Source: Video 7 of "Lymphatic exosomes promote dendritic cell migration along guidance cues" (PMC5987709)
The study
The authors collect vesicle fractions rich in exosomes (EEV fractions) from the basolateral culture medium of primary human dermal lymphatic endothelial cells, either unstimulated (steady state, ss) or treated with the inflammatory cytokine TNFα, and test what they do to human dendritic cells.

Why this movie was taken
It is one of three movies (Videos 6, 7 and 8) of the confined migration assay, listed in the order EEV-free supernatant, ss-EEV fractions, TNFα-EEV fractions; by that order this one is the ss-EEV condition (its own caption does not say). Mature dendritic cells derived from human blood monocytes are confined in a space 6 µm high, with the fractions randomly distributed and no directional guidance cue. Single panel, brightfield, no fluorescent marker. The methods give one image every 60 s; no clock is printed, and the time span of this clip is not stated. The white scale bar has no printed length (it is 10 µm in the matching figure stills, but this is not confirmed for the movie).

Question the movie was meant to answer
What shape do confined dendritic cells take, and how do they move, in the presence of ss-EEV fractions?

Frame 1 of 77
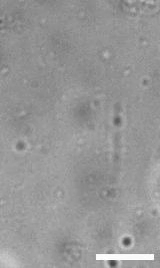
Mature dendritic cells are built to travel: after sensing inflammation they leave tissue, enter lymphatic vessels and head for lymph nodes. In other work, confined dendritic cells move in an amoeboid way, with actin polymerisation pushing out the front, myosin II squeezing the rear, and little need for strong adhesion. A ceiling 6 µm high imposes that confinement here by flattening the cell between two surfaces. Lymphatic endothelial cells supply the second part, vesicles that can carry surface proteins and signalling molecules to a dendritic cell. Because the vesicles are scattered without a gradient, the assay asks whether they alter protrusion, shape and random motility, rather than whether they steer the cell. This is probably the resting-endothelium condition, and judging its effect requires the companion movies.

At the start, no whole dendritic cell can be identified with confidence. A granular, refractile body cut off by the field's edge is probably part of one, its texture consistent with organelles and vesicles, but its shape and polarity cannot be read. The small round specks elsewhere are too large to be single exosomes, which are around 100 nm and unresolvable in brightfield; they are more likely debris. One still frame says nothing yet about movement.

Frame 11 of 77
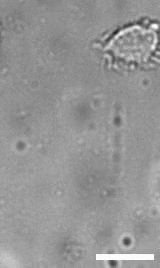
A dendritic cell is crawling into view, which confirms that the cut-off granular body was part of a cell. Its thin fringe enters first and pushes ahead from the start, slowing only around frames 2–4, and the bright-rimmed body follows from about frame 6. The surrounding specks stay fixed throughout, so this is active movement rather than flow or drift. A fringe of folds and finger-like ruffles lines the side facing the advance, while the opposite margin is smoother and carries a small knob from about frame 9. That asymmetry fits a polarised cell extending thin, actin-rich veils, as mature dendritic cells do in other work, though actin itself is unlabelled.

The folds are rearranged from one image to the next, longest around frame 9 and shorter by frame 11, which suggests repeated extension and retraction. By then the body is compact, a bright rim enclosing granular cytoplasm, with small projections at one pole. The front advances about one scale bar in ten frames, a modest pace. Whether vesicles drive any of this cannot be told from one cell.

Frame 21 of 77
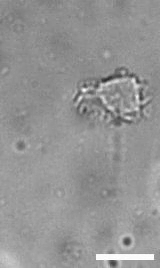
The dendritic cell keeps migrating persistently, advancing almost another scale bar and bringing its whole body into view. If the bar is 10 µm and images are 60 s apart, it covers roughly 1 µm per minute, slow for a confined dendritic cell. The polarity holds: the front keeps throwing out veils while the rear stays smooth, rounded and carries the same small knob. That fits actin-driven protrusion ahead with a contractile rear, though neither is labelled.

The protrusive zone moves along the leading side. A thin veil spreads ahead around frames 13–14, ruffles dominate by 16–18, and by frame 21 a broad arm with folds reaches sideways as the body becomes angular. The cell is probably exploring a new direction, but its body has not clearly turned.

Dark round spots travel with the cytoplasm from frame 15 to frame 20, then are no longer distinct in frame 21. They may be macropinosomes formed by closing ruffles, or engulfed debris; vesicle uptake cannot be inferred.

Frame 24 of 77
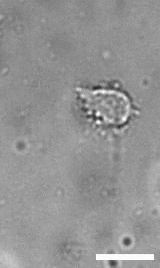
The dendritic cell resolves its sideways exploration by compacting, and its body shifts toward the side where the arm had extended. By frame 22 the arm has shortened into folds and the angular body has rounded. Over the next two frames the leading tip hardly advances while the opposite margin draws in, so the body probably partly fills the space the arm had occupied. Cortical actomyosin contraction behind a protruding front would produce this, though simple arm retraction contributes too.

By frame 24 the cell is a short teardrop: ruffles and a pointed projection gather at the front, opposite a smooth arc bearing a few short spikes. The body moved about a quarter of a scale bar, obliquely between its old heading and the arm, which now supports the start of a turn. The knob remains on the trailing margin, so the rear has not fully reorganised. A small dark spot emerges behind the cell as it withdraws; the same spot lay there before the cell arrived, so it is uncovered debris and not a shed fragment.

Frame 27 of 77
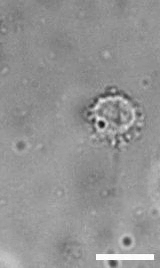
The dendritic cell abandons the pointed front it had just built and rounds up, so the turn I inferred last time is not sustained. Within one frame the projection is gone and its side is blunt. Short spikes and folds then spread around much of the body, densest on the margin opposite the persistent knob, which suggests that the earlier front-rear axis partly survives. The rim and knob advance only about 0.1–0.15 of a scale bar along that axis; the outline also shifts away from the lost projection, but largely because the projection retracts. Local actin disassembly with cortical contraction could produce this, leaving several small protrusive sites competing until one wins.

A dark spot sharpens from an elongated mark among the folds into a round one about 1 µm across (if the bar is 10 µm). It moves with the body, so it is attached or internal. A macropinosome formed by a closing fold is plausible, but captured debris would look similar.

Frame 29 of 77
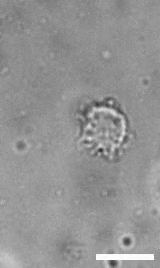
The dendritic cell ends its period of competing protrusions and repolarises, and its body starts to advance into the newly chosen side. By frame 28 the spikes on one flank have largely gone, leaving a smooth arc continuous with the knob-bearing rear, while several longer fingers extend from the opposite flank and the side facing away from the knob. The body then moves obliquely toward them, just over a quarter of a scale bar in two frames, slightly faster than its earlier average.

In frame 29 the outer fringe on the flank has hardly advanced, yet the fingers look shorter because the body has closed up behind them; a faint curved edge may be a veil joining their tips. Actin-rich protrusion ahead with rear contraction would explain this, though neither is labelled.

The sharp dark spot is already indistinct by frame 28. That weakens the macropinosome reading: it could equally have been a transient gap between folds, or have left focus.

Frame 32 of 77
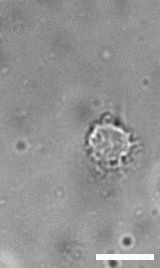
The dendritic cell drops the flank it had begun to move into and realigns with its older axis, advancing almost directly away from the knob. The repolarisation I described at frame 29 was therefore only partial. In frame 30 the body barely shifts, turning angular while that flank's fringe narrows to fingers at one corner. Most of the advance comes by frame 31, as the rear draws into a smooth, taut arc with the knob at its apex. By frame 32 those corner fingers are gone, and spikes and folds occupy the front and the opposite flank.

The net move is about a quarter of a scale bar in three frames, close to its earlier pace but uneven. Rear contraction alternating with protrusion would fit, though neither force is measured. The knob stands out more clearly yet travels with the cell, so it may be a small uropod-like tail or a bleb. The faint specks emerging behind it were already there before the cell arrived, so they are uncovered debris and not shed membrane.

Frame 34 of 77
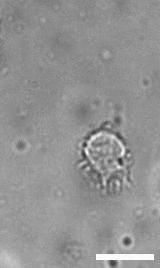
The dendritic cell consolidates a single front along its older axis, so the realignment I described at frame 32 holds. In frame 33 its bright rim forms a smooth arc around the rear and sides but breaks up at the front, where folds gather. By frame 34 the body tapers forward into a row of parallel, finger-like folds, with a faint sheet between them and the spikes on one flank. This resembles a ribbed or folded veil, probably actin-supported.

The leading fringe gains about a quarter of a scale bar and the rear about half that, so the cell lengthens: protrusion outpaces rear retraction here, the reverse of the earlier closing-up. The flank fingers from frame 32 give way to a thin fold along that side, and a dark pocket opens at the rim beside the front by frame 34.

The knob still follows the rear, while a dark spot beside it stays put as the cell pulls away. That spot was in the same place before the cell arrived, so it is debris the cell crossed and not a membrane remnant.

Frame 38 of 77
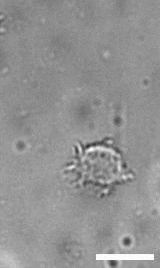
The dendritic cell loses the single front it had formed and divides protrusion among several sites, so the consolidation I described at frame 34 was brief. By frame 35 the ribbed veil has collapsed to a faint fringe and the body has rounded. In frames 36 and 37 a forked finger pushes out ahead while folds fan from both flanks. By frame 38 the front is a short remnant, with fingers massed on one flank and a pointed projection on the other.

The rear arc and knob advance about a quarter of a scale bar, but the leading edge gains almost nothing, so the cell shortens and widens. Rear contraction against a stalled front would do this, with actin assembly probably shifting to the flanks.

A dark spot at the rim gains a bright surround in frame 36 as the cell margin spreads past it, then is gone. A closing macropinosome fits, as does a gap between folds.

Far behind, granular material appears at the field's edge in frame 38, possibly a second cell.

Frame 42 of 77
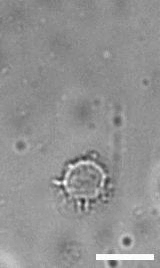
The dendritic cell lets one flank win the competition among its protrusions, steers toward it, then shifts protrusion back to its older front. By frame 39 the pointed projection has gone and its flank is a smooth arc, while long fingers extend from the opposite flank. Probably the smooth side became a temporary contractile rear. The body moves obliquely toward those fingers, mostly by frame 40. By frame 42 they have shrunk to one spike, and two parallel fingers extend at the front, where a faint curved edge may be a thin veil. The last step is mainly forward, making about a third of a scale bar overall, close to the earlier pace. The knob keeps trailing.

A dark pocket beside the fingers in frame 40 is ringed by the bright margin in frame 41 and gone by frame 42. A cup closing into a macropinosome fits, but no vacuole is seen inside afterwards, so a filled gap is equally possible.

The granular material far behind is absent from frame 39 onward, so a second cell remains unconfirmed.

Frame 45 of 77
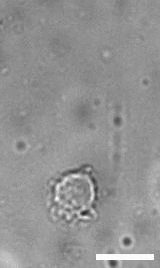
The dendritic cell merges its separate fingers into a broad front spanning the old leading edge and one flank, and moves obliquely into it. In frame 43 the lone flank spike is joined by several fingers while the paired front fingers give way to a ruffled patch. By frame 44 the fringe is nearly continuous and the bright rim breaks up behind it, whereas the opposite flank sheds its spikes and becomes a smooth arc with the rear. This again links the smooth margin to the retracting side, probably through cortical actomyosin.

The body advances about a quarter of a scale bar in three frames, more evenly than before, with front and rear moving by similar amounts. In frame 45 the flank fringe draws in against the body, and lobed folds concentrate ahead. At the front's far corner they surround a dark pocket, perhaps a macropinocytic cup or just a gap between folds; internalisation is not shown.

The knob still trails, now on a slightly tapered rear, which modestly favours a small uropod-like tail over a transient bleb.

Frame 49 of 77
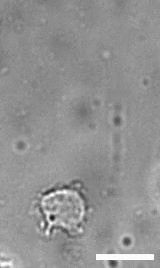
The dendritic cell splits its broad front, briefly loses a clear polarity, then rebuilds protrusion at its two front corners. By frame 46 a ribbed sheet stands ahead of a taut, rounded body. In frame 47 the sheet is gone, short spikes surround the cell and the body barely advances. A projection then grows from one front corner in frame 48, joined by a blunter one opposite, leaving a concave edge between them. The body resumes its oblique path, covering about a third of a scale bar overall, with the knob still trailing.

A dark pocket at the rim beside that first corner in frame 47 becomes a round spot enclosed by granular cytoplasm, then moves with the cell through frame 49. This is the strongest case yet for a macropinosome, though engulfed debris or a particle carried above or below the cell remains possible. The earlier pocket at the other corner disappears without a traceable internal spot.

A sharp, bright structure enters ahead at the field's edge, possibly another cell.

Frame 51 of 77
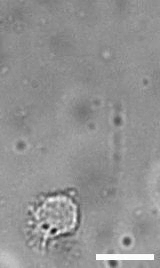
The dendritic cell resolves its two competing front corners in favour of one and keeps steering obliquely that way. In frame 50 the concave edge between them fills in and the losing corner shrinks. By frame 51 that corner has merged into a smooth margin, while fingers fan from the winning corner along the adjoining flank. Actin assembly probably concentrates there as actomyosin pulls in the smooth side. The body covers just under 0.2 of a scale bar in two frames, close to its earlier pace, with the knob still trailing.

The first dark spot again travels with the cell, which supports its being internal or attached. A second pocket appears in frame 50 where the concave edge meets the winning projection, and by frame 51 it is a sharp spot inside the bright rim. A gap roofed over by protrusions and sealed as a macropinosome fits well, but one frame of persistence does not prove internalisation, and vesicle uptake remains untested.

The bright structure ahead lasted a single frame and is gone by frame 50, so it may have been loose debris as easily as another cell. The diffuse glow there has been present, unchanged, since the first frame and is not its remnant.

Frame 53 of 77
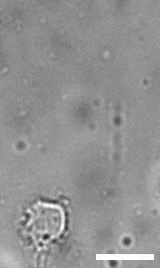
The dendritic cell draws its rear in and pushes a long process forward, tapering toward it. The fan of flank fingers shortens into ruffles in frame 52. By frame 53 one pair of parallel lines reaches at least a third of a scale bar ahead, where the field's edge cuts it off; it is either two fingers or the edges of one narrow process. The rear and opposite flank form a continuous, taut arc with the knob still trailing. Actin-rich protrusion coordinated with rear actomyosin contraction would produce this. The body moves just under 0.2 of a scale bar, shared about evenly between the two frames, so the long-term pace holds.

Both dark spots persist, strengthening the case that they are internal or attached. They also turn around each other: the newer, larger one follows the body, while the older shifts forward to the base of the new process. That fits mobile macropinosomes in flowing cytoplasm better than fixed surface debris, although moving folds or captured particles remain possible.

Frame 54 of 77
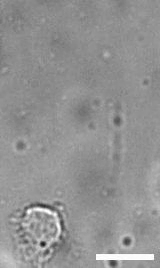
The dendritic cell converts its narrow forward process into a broad, folded front and moves its body in behind it. Lobed ruffles and granular material now spread around the base of the process. Only a short stretch of the process shows ahead, but the field's edge cuts it off and the body has moved closer to that edge, so whether it was withdrawn or simply widened by new protrusion cannot be told. Fingers also lengthen again from the flank on the turning side. The rear and opposite flank stay a smooth, taut arc and shift obliquely by about 0.13 of a scale bar in this single frame, at or slightly above the long-term pace. Rear actomyosin contraction pushing cytoplasm into an actin-rich front would fit.

The knob still trails, which again favours a stable tail-like structure over a transient bleb. The larger dark spot moves with the body, so it remains internal or attached. The smaller one at the base of the process can no longer be identified with confidence among the folds, which weakens my reading of two mobile macropinosomes; it may have been a gap between protrusions.

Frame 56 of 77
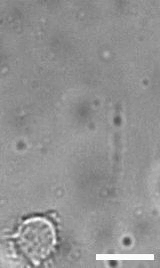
The dendritic cell retracts its broad folded front and concentrates protrusion into two processes, one on the turning-side flank and one ahead, while its body keeps moving obliquely between them. In frame 55 most flank fingers have shortened, leaving a thin one, and the lobed front gives way to fainter folds with a narrow process. By frame 56 the flank process has a thick base drawn out from the cell body and reaches the field's edge, so its full length is hidden; the body also tapers to a point ahead, with ruffles between the two. Actin assembly probably concentrates at these corners while cortical actomyosin tightens the smooth rear. Rear and knob move together by about 0.2 of a scale bar, the usual pace.

The larger dark spot is gone by frame 55. A macropinosome could have shrunk, fused or left focus, but a captured particle or a gap between folds could also vanish from view, so its identity remains unresolved.

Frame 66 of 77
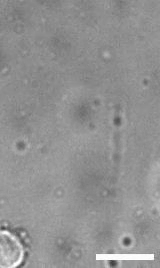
The dendritic cell completes its turn toward the flank, but not by simply following the long process there. By frame 58 that process has shortened into fingers, and until about frame 59 the body still travels mainly forward. From frame 60 it broadens toward the flank while its former leading side becomes a smooth arc, and nearly all later movement is sideways and out of view. Front actin assembly has probably shifted to the flank, with cortical contraction taking over the old front; both are inferred.

The knob moves about 0.6 of a scale bar in ten frames, roughly a quarter below the usual pace, so the turn slows the cell without stopping it. The knob still trails after the turn, supporting a lasting tail-like structure. In frames 60–61 fine strands extend from the rear toward a stationary speck and are gone by 63; they may be brief retraction fibres. A dark pocket among the flank folds in frames 59–61 is not traceable inside the cell afterwards, so it is probably a gap between them.

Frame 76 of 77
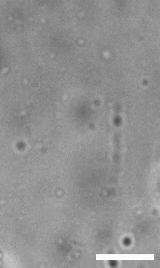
The dendritic cell completes its sideways exit, with its body pulling ahead while the knob-bearing tail lags. From frame 66 to 69 the bright rim of the body recedes by just over a fifth of a scale bar, near its usual pace, but the knob moves only about two-thirds as far in that direction and stands farther behind the rim on a lobed stalk. The tail then follows, and by frame 76 only a trace of the cell remains at the field's edge, beside a diffuse glow that was there from the start. Rear attachment or delayed rear contraction could produce this lag, which further supports a uropod-like tail. Front activity can no longer be judged.

No obvious new remnant marks the path, and the surrounding specks mostly stay put, so the cell leaves by active migration. Overall this cell kept a mostly compact body, remodelled its veils and fingers almost continuously, and migrated slowly but persistently with changes of direction. Whether the vesicles contribute requires the companion movies and more cells.

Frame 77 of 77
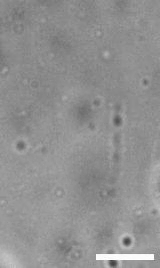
The dendritic cell's last visible trace leaves the field, so the tail has followed the body out. The diffuse glow at the exit edge was there, equally bright, before the cell arrived, so it is not part of the cell. The lag at frame 76 was therefore a delay rather than a lasting tether, which fits late rear detachment or contraction, though neither can be measured here.

Most specks keep their places, but a few faint, ring-like ones vanish, appear or sharpen between the two images. They are probably loose particles diffusing or shifting in focus within the gap; they are far too large to be read as single exosomes, so they say nothing about where the vesicles are. The pale, curved glow at the opposite edge has kept its place and brightness since the first frame, which a migrating cell would hardly do; it is more likely an out-of-focus feature of the chamber.

The movie ends with one cell's behaviour: compact, constantly reshaping its protrusions, slow yet persistent.

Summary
Dendritic cells crawl by pushing out actin-rich protrusions and contracting the rear, and in tissue they can do so without integrins (PMC7395046); neither force was labelled here. At 60 s per image, the clip spans about 76 min. One cell entered by frame 11 (10 min) as stationary specks showed that it was not drifting. Its front of veils and fingers opposed a smooth rear carrying a knob. From frame 21 to 61 (20–60 min) it rebuilt its front every few minutes: rounding with spikes around it (27, 47), corner or flank fingers (29, 42), a ribbed sheet (34), a folded front (54). The body still moved about two bar lengths between frames 29 and 54, fairly directly. From about frame 60 it turned toward one flank, and it left by frames 76–77, knob last.

The main specks uncovered along its path were there before it came, so no shed membrane was seen. The edge glows were unchanged from the start and are not evidence of other cells.

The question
This movie answers partly. In what is probably the ss-EEV condition, one dendritic cell stays compact, rounded to angular, with short, changing fingers and ruffles and only brief longer processes (frames 29, 42, 53–56). It moves slowly but persistently, at about 0.08 bar lengths per frame over five-frame steps (0.8 µm per minute if the bar is 10 µm), with changes of direction (frames 11–66).

Set beside the companion movies, it is intermediate in shape. The Video 6 cell (EEV-free by order) is a smoother oval, and the Video 8 cell (TNFα-EEV by order) extends much longer processes. The outline fills about 0.95, 0.90 and 0.86 of its convex hull in Videos 6, 7 and 8. Speed does not rise with protrusion: about 0.11, 0.08 and 0.06 bars per frame. With one tracked cell per movie, differing image quality and unresolved vesicles, this ordering cannot show that the vesicles caused it.

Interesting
1. The knob trails through repeated front changes and the final turn, and lags on a stalk at exit (frames 9–76). It could be a small uropod that stabilises the rear; dendritic cell uropods contract under RhoA control and are enriched in CD44 (PMC12456409). Persistence is well supported; identity is moderately so. Test: label myosin II, ezrin and CD44, then inhibit ROCK.

2. Dark pockets form repeatedly at the protruding rim (frames 25–27, 34–36, 40–41). Two become enclosed and travel with the body, one in frames 47–53 and another in 50–54, before being lost from view. They may be macropinosomes; confidence is low to moderate, since captured debris would look similar and mature dendritic cells reduce macropinocytosis (PMC7395046). Test: fluorescent dextran with labelled vesicles, with and without EIPA, a macropinocytosis inhibitor.

3. The main body is only about 0.6–0.7 bar lengths wide in frame 42. If the bar is 10 µm, that is 6–7 µm, small for a dendritic cell flattened under a 6 µm ceiling. Cells in Videos 6 and 8 look similarly small against an equally long bar, so this is not peculiar to one cell. Either the cells are barely compressed or the bar is longer, which would raise the speed too. Confidence in the ratio is high, in its cause low. Test: check pixel calibration and measure cell height by confocal imaging.

